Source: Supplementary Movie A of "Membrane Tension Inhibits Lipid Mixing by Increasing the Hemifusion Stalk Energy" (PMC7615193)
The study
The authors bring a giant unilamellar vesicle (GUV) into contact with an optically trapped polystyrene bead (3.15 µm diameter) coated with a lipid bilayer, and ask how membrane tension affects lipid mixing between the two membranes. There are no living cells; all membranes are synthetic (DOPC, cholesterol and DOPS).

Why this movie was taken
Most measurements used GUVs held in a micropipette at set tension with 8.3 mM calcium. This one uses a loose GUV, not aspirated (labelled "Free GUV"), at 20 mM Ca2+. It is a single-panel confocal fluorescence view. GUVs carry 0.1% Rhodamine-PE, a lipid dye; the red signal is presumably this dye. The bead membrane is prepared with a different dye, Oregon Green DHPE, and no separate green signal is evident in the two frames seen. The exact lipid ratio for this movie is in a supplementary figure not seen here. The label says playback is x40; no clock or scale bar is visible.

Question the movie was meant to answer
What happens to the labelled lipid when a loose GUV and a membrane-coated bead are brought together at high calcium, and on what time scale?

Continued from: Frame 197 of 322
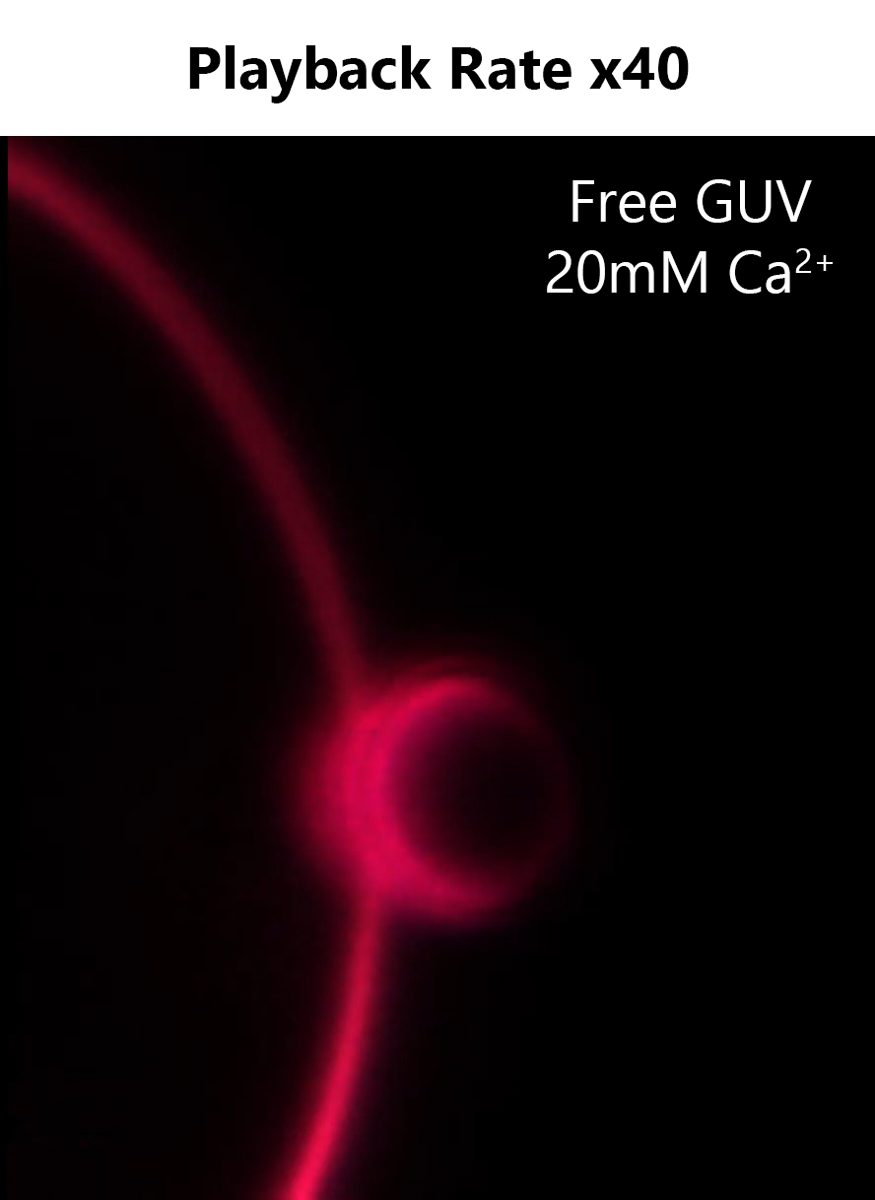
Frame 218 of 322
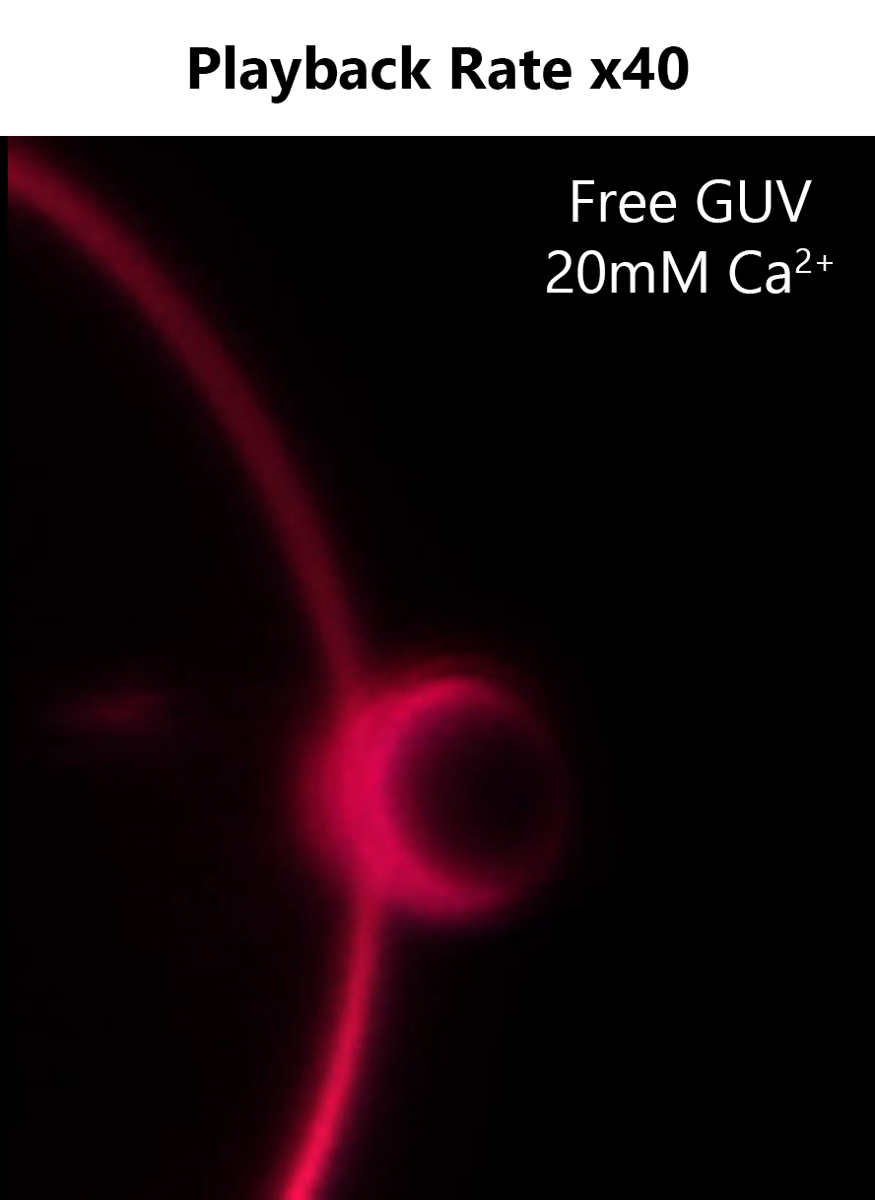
The vesicle and bead stay joined and Rhodamine-PE still creeps forward over the bead, though by little in this short interval. Both arms gain some signal toward the far side: two-thirds of the way round, it rises from just over 30% to about 34% of the contact, while the far rim and the contact are essentially unchanged. The step is small, but it has the same direction and pace as before. It fits lipid that is mobile yet strongly hindered on the bead, and gives no sign that spreading has stopped. Bead refraction may still make the remaining gradient look steeper than it is.

The vesicle contour beside the contact is intact and similarly bright, so attachment has caused neither rupture nor obvious lipid depletion. A faint labelled smear now appears inside the vesicle's outline, away from the contact and unconnected to it. It is probably a small enclosed vesicle or membrane fragment drifting through focus, like the earlier one, rather than material entering through a fusion pore.

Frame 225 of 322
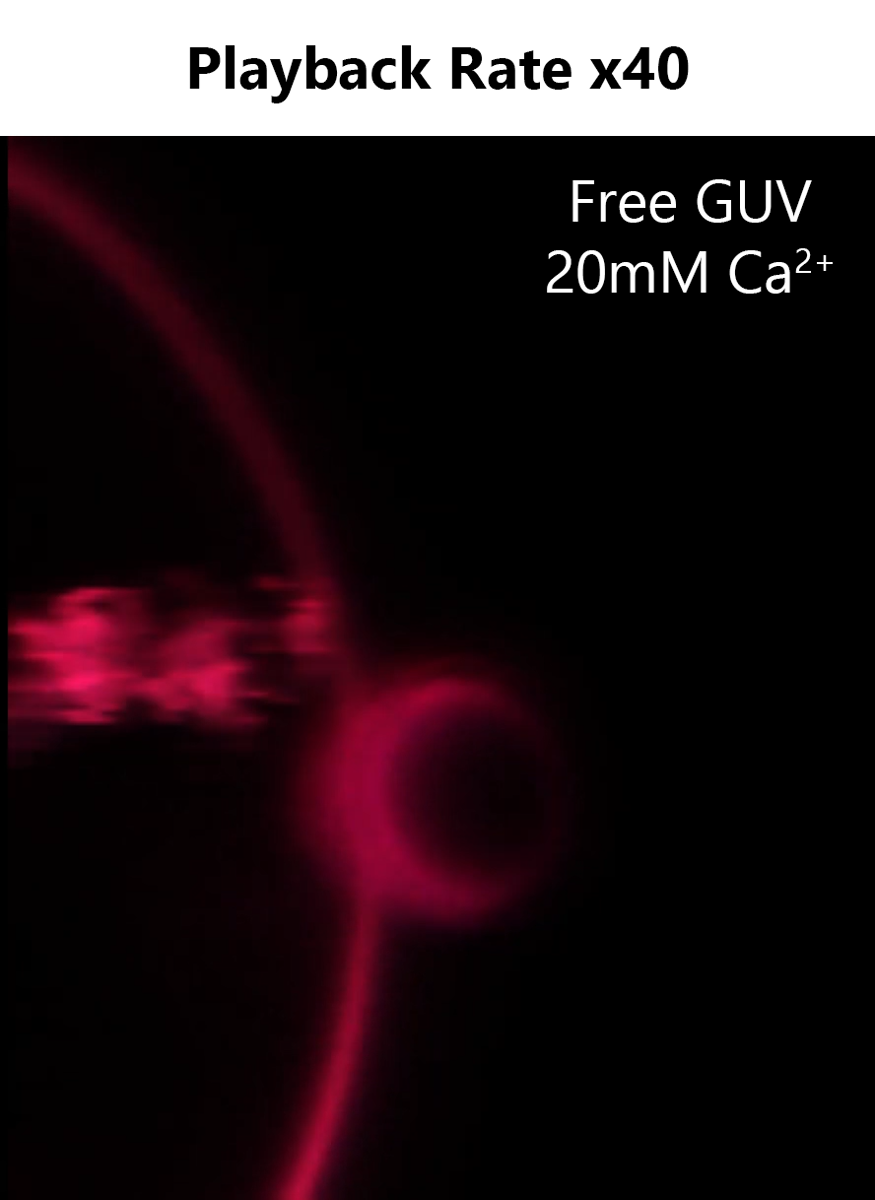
A mobile labelled membrane inside the vesicle has moved strongly into focus, while the vesicle-bead junction itself looks unchanged. The faint smear seen earlier is probably the edge of this same body, now bright and reaching the vesicle membrane just above the contact. Its line-by-line jagged outline shows it moving during the scan, so its apparent lobes may be one jostling vesicle or membrane clump rather than several. It stops at the vesicle contour, which supports its being enclosed, although a body above or below the focal plane is possible. Nothing links it to lipid transfer or a fusion pore.

The contact, the bead's arms and the vesicle contour on both sides have all dimmed by the same factor, to about 70%. Lipid draining from vesicle to bead, or a focus shift, should not dim every structure equally; the display is probably rescaled to the brightest object, now this body. Relative to the contact, the Rhodamine-PE crescent is unchanged within the measurement, so one image interval is too short to show further spread.

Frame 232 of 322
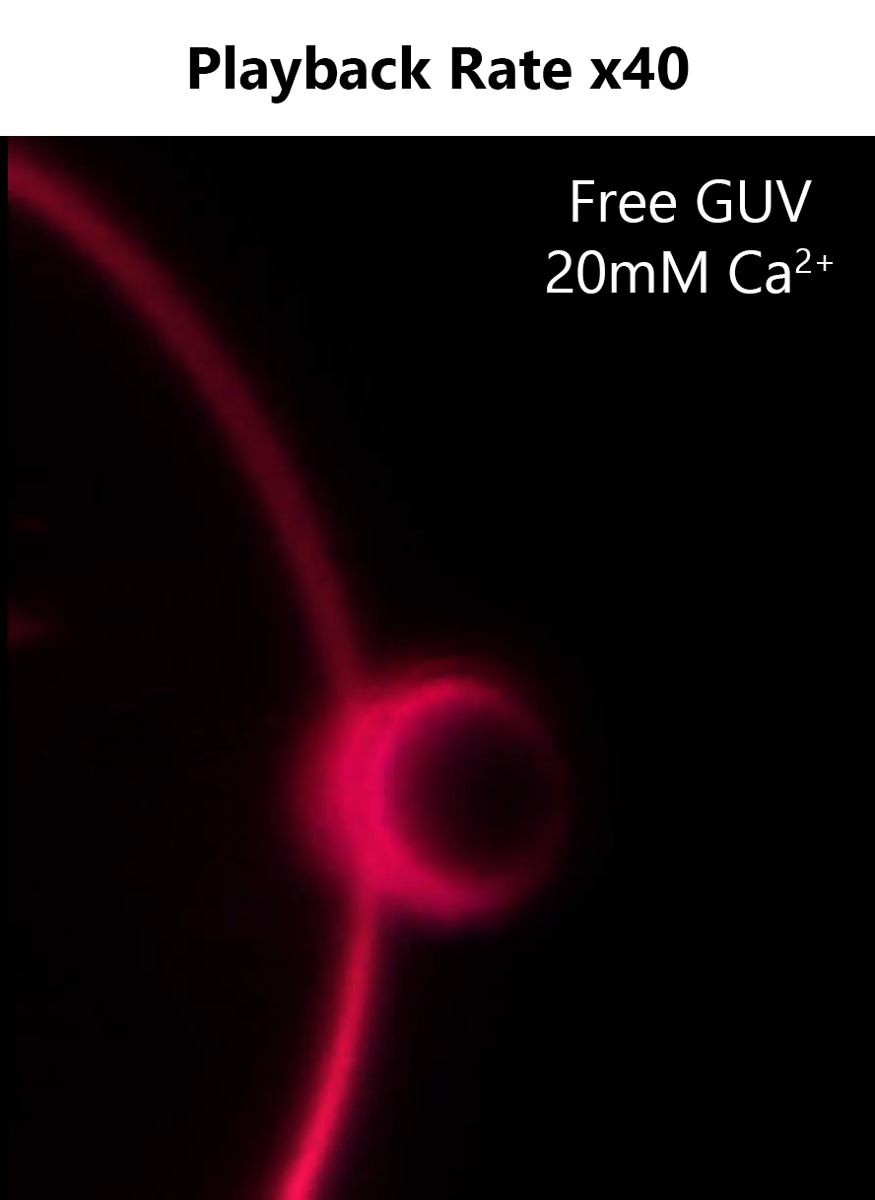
The vesicle and bead are still firmly joined now that the mobile labelled membrane has left the contact region. Only faint traces of it remain deeper inside the vesicle. Neither the vesicle contour nor the bead keeps any added membrane or lasting deformation, so the body passed by without visibly fusing, which again fits a small enclosed vesicle drifting through focus.

Rhodamine-PE signal recovers together, and by the same factor, at the contact, along the bead's arms and in the vesicle membrane on both sides. Such a uniform rebound argues against lipid loss, bleaching or focus as the cause of the earlier dimming and supports display scaling driven by the bright body.

The far rim is easier to follow as a thin line. Part of that is the shared rebound, but the outer bead surface also gains slightly against both the contact and the vesicle membrane, as slow lipid spreading would give. The step is near the limit of what one image can show. A steep gradient persists, so lipid on the bead still exchanges far more slowly than in a free bilayer.

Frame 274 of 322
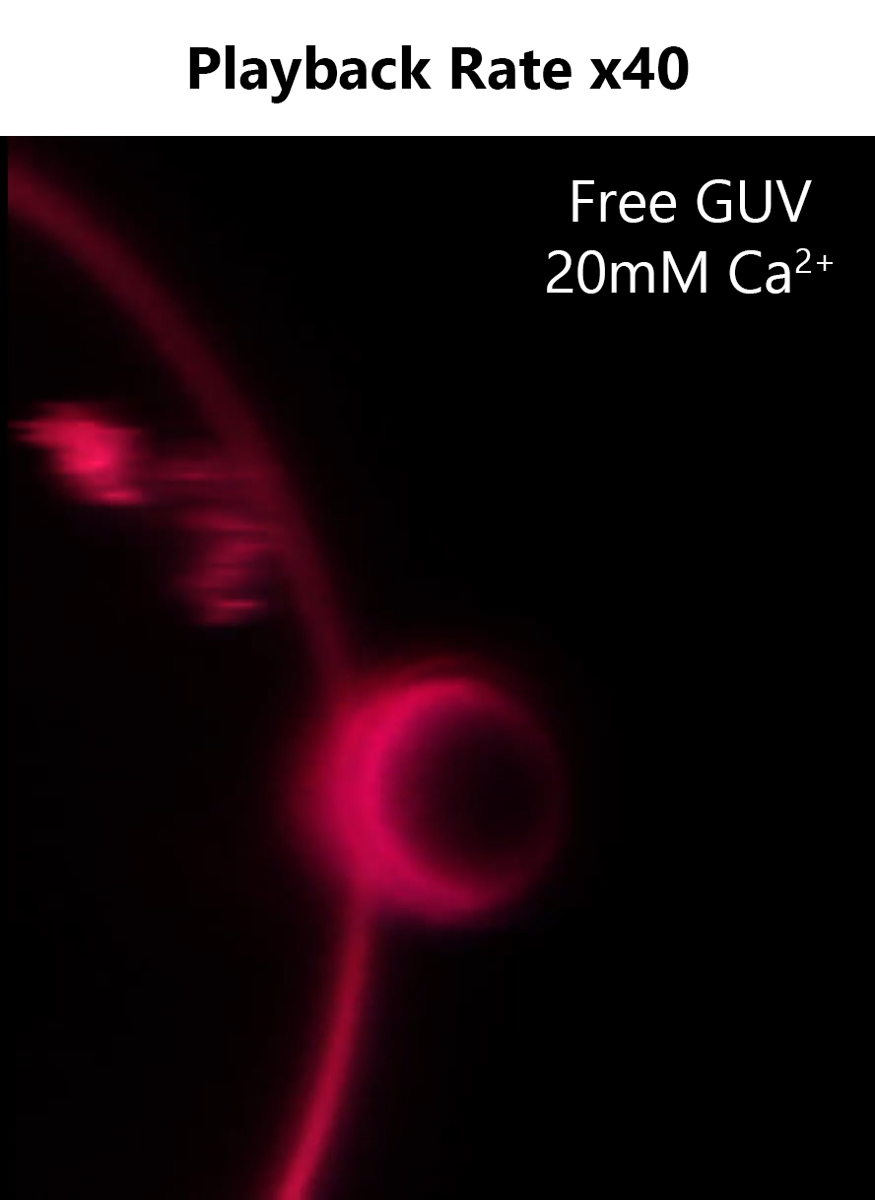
Rhodamine-PE signal is building up at the bead as a whole while its outward spread pauses. From the middle of this interval the contact and the arms brighten by about a third relative to the vesicle membrane. The shape of the crescent stays the same: two-thirds of the way round, the signal holds near 38% of the contact and the arms gain no clear length. More labelled membrane adhering at the contact could do this, or dye entering faster than it spreads, or the bead moving closer to focus. An equal gain at contact and arms makes the focus change hard to exclude. Because the contact has become brighter than the vesicle membrane, the vesicle contour looks dimmer on the rescaled display without having lost lipid.

The mobile labelled membrane inside the vesicle returns abruptly after a long absence. It appears as a bright clump with a fainter streaked part reaching the vesicle membrane, above the bead. Its torn, line-by-line look again indicates fast motion during the scan, so a small enclosed vesicle or membrane cluster jostling through focus remains likely. Touching the membrane in this plane does not show that it has adhered or fused there. The contact, bead and contour dim together as it appears, as before, which again favours display scaling over lipid loss.

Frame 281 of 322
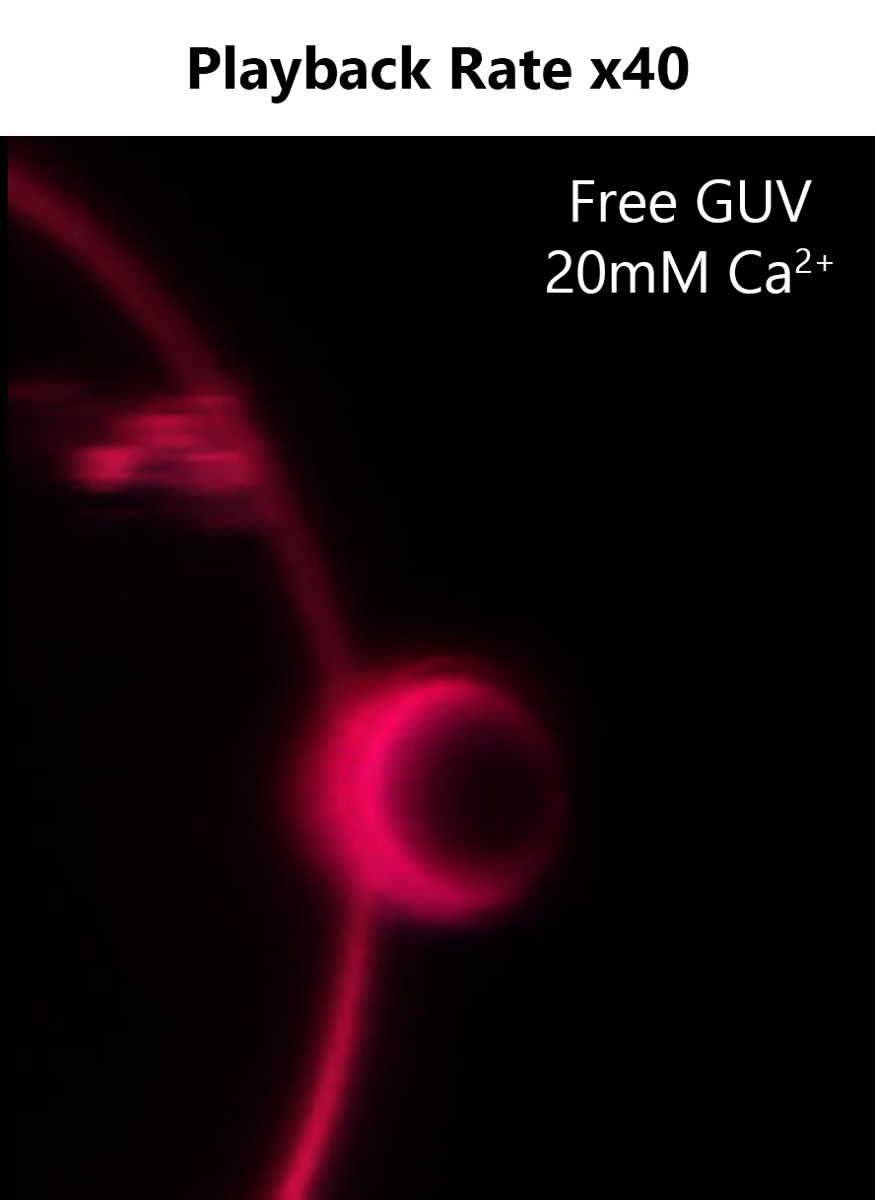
The mobile labelled membrane keeps jostling inside the vesicle while the vesicle and bead stay joined. The bright clump and the streaked part nearer the bead have given way to one smeared band, which now lies against the inner face of the vesicle membrane farther from the bead. Such rapid rearrangement fits a loose, enclosed vesicle or membrane cluster driven by thermal motion or flow. Calcium could in principle make it stick if calcium is also present inside, but one image of apposition shows neither adhesion nor fusion, and the vesicle contour beside it remains continuous.

Rhodamine-PE at the contact and along the bead's near arms is brighter again now that the body is less intense, and the vesicle contour brightens with them, so most of this is display scaling. A small gain is left over on the bead: two-thirds of the way round, the signal edges above 40% of the contact, while the far rim has not gained on the vesicle membrane. That may be spreading resuming after its pause, but one image interval cannot establish it.

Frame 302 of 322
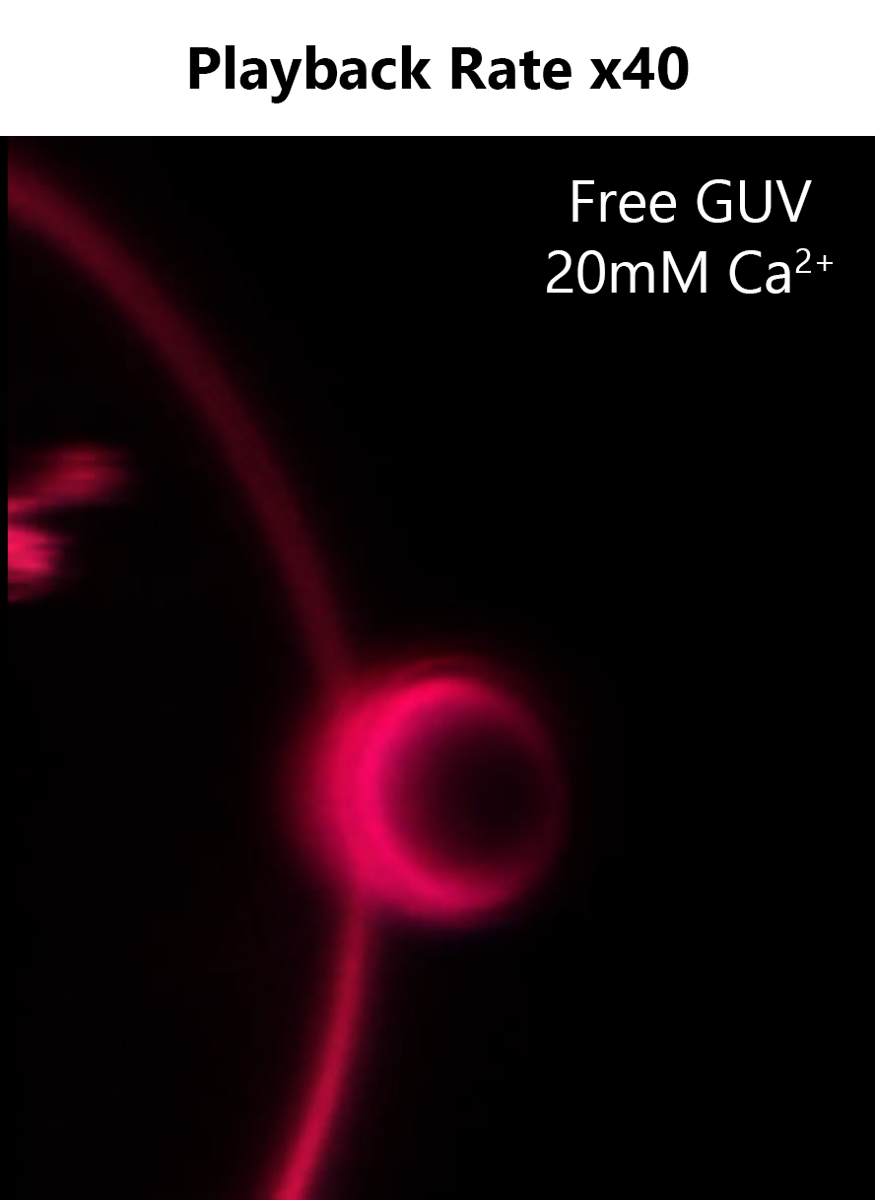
Labelled lipid is spreading over the bead again. Rhodamine-PE two-thirds of the way round rises from about 42% to 48% of the contact signal, both arms lengthen, and the far rim brightens while the contact itself stays level. The crescent is therefore becoming less steep. A bead drifting into focus would tend to brighten contact and arms together, so slow redistribution of lipid along the bead fits better. The bead sits no deeper in the vesicle contour, which speaks against wrapping as the cause.

The mobile labelled membrane has come away from the vesicle's inner face, so its earlier apposition was transient contact rather than lasting adhesion or fusion. It first broadened into a bright, ragged mass still close to the membrane, then withdrew deeper into the lumen, where two lobes remain in focus. The vesicle contour it touched is smooth, with no patch or tether left behind. An enclosed vesicle or cluster moving freely fits best. Its failure to stick cannot be read as low calcium inside, because its composition and time in contact are unknown.

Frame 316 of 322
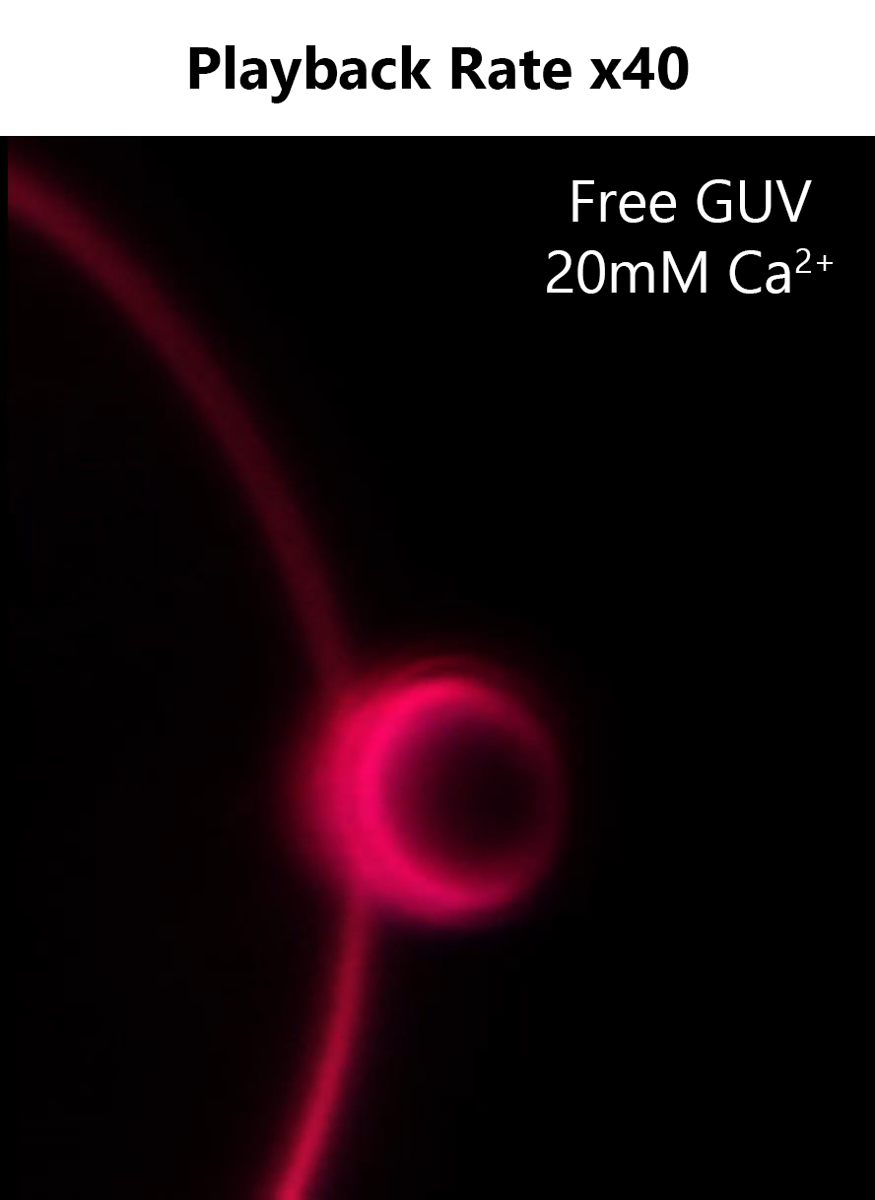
The vesicle and bead end the movie stably joined, with labelled lipid still moving outward over the bead. Rhodamine-PE two-thirds of the way round rises from about 48% to more than 50% of the contact signal, the far rim reaches about a fifth of it, and both arms close further, so the crescent is turning into a graded but nearly complete ring. The contact is still brightest and has hardly changed. If playback is at ordinary video rate, the gradient has relaxed over several minutes, far slower than diffusion through a fluid, continuous bead bilayer. Strongly hindered lipid motion on the bead remains the simplest reading, with optical exaggeration by the bead possible. Wrapping is less likely as the driver, because the bead has not sunk into the vesicle, but a thin adhered layer near the contact is not excluded.

The mobile labelled membrane has left the imaged part of the lumen, first fading to a trace and then disappearing. The vesicle contour stays smooth and the junction intact, supporting an independent enclosed body.

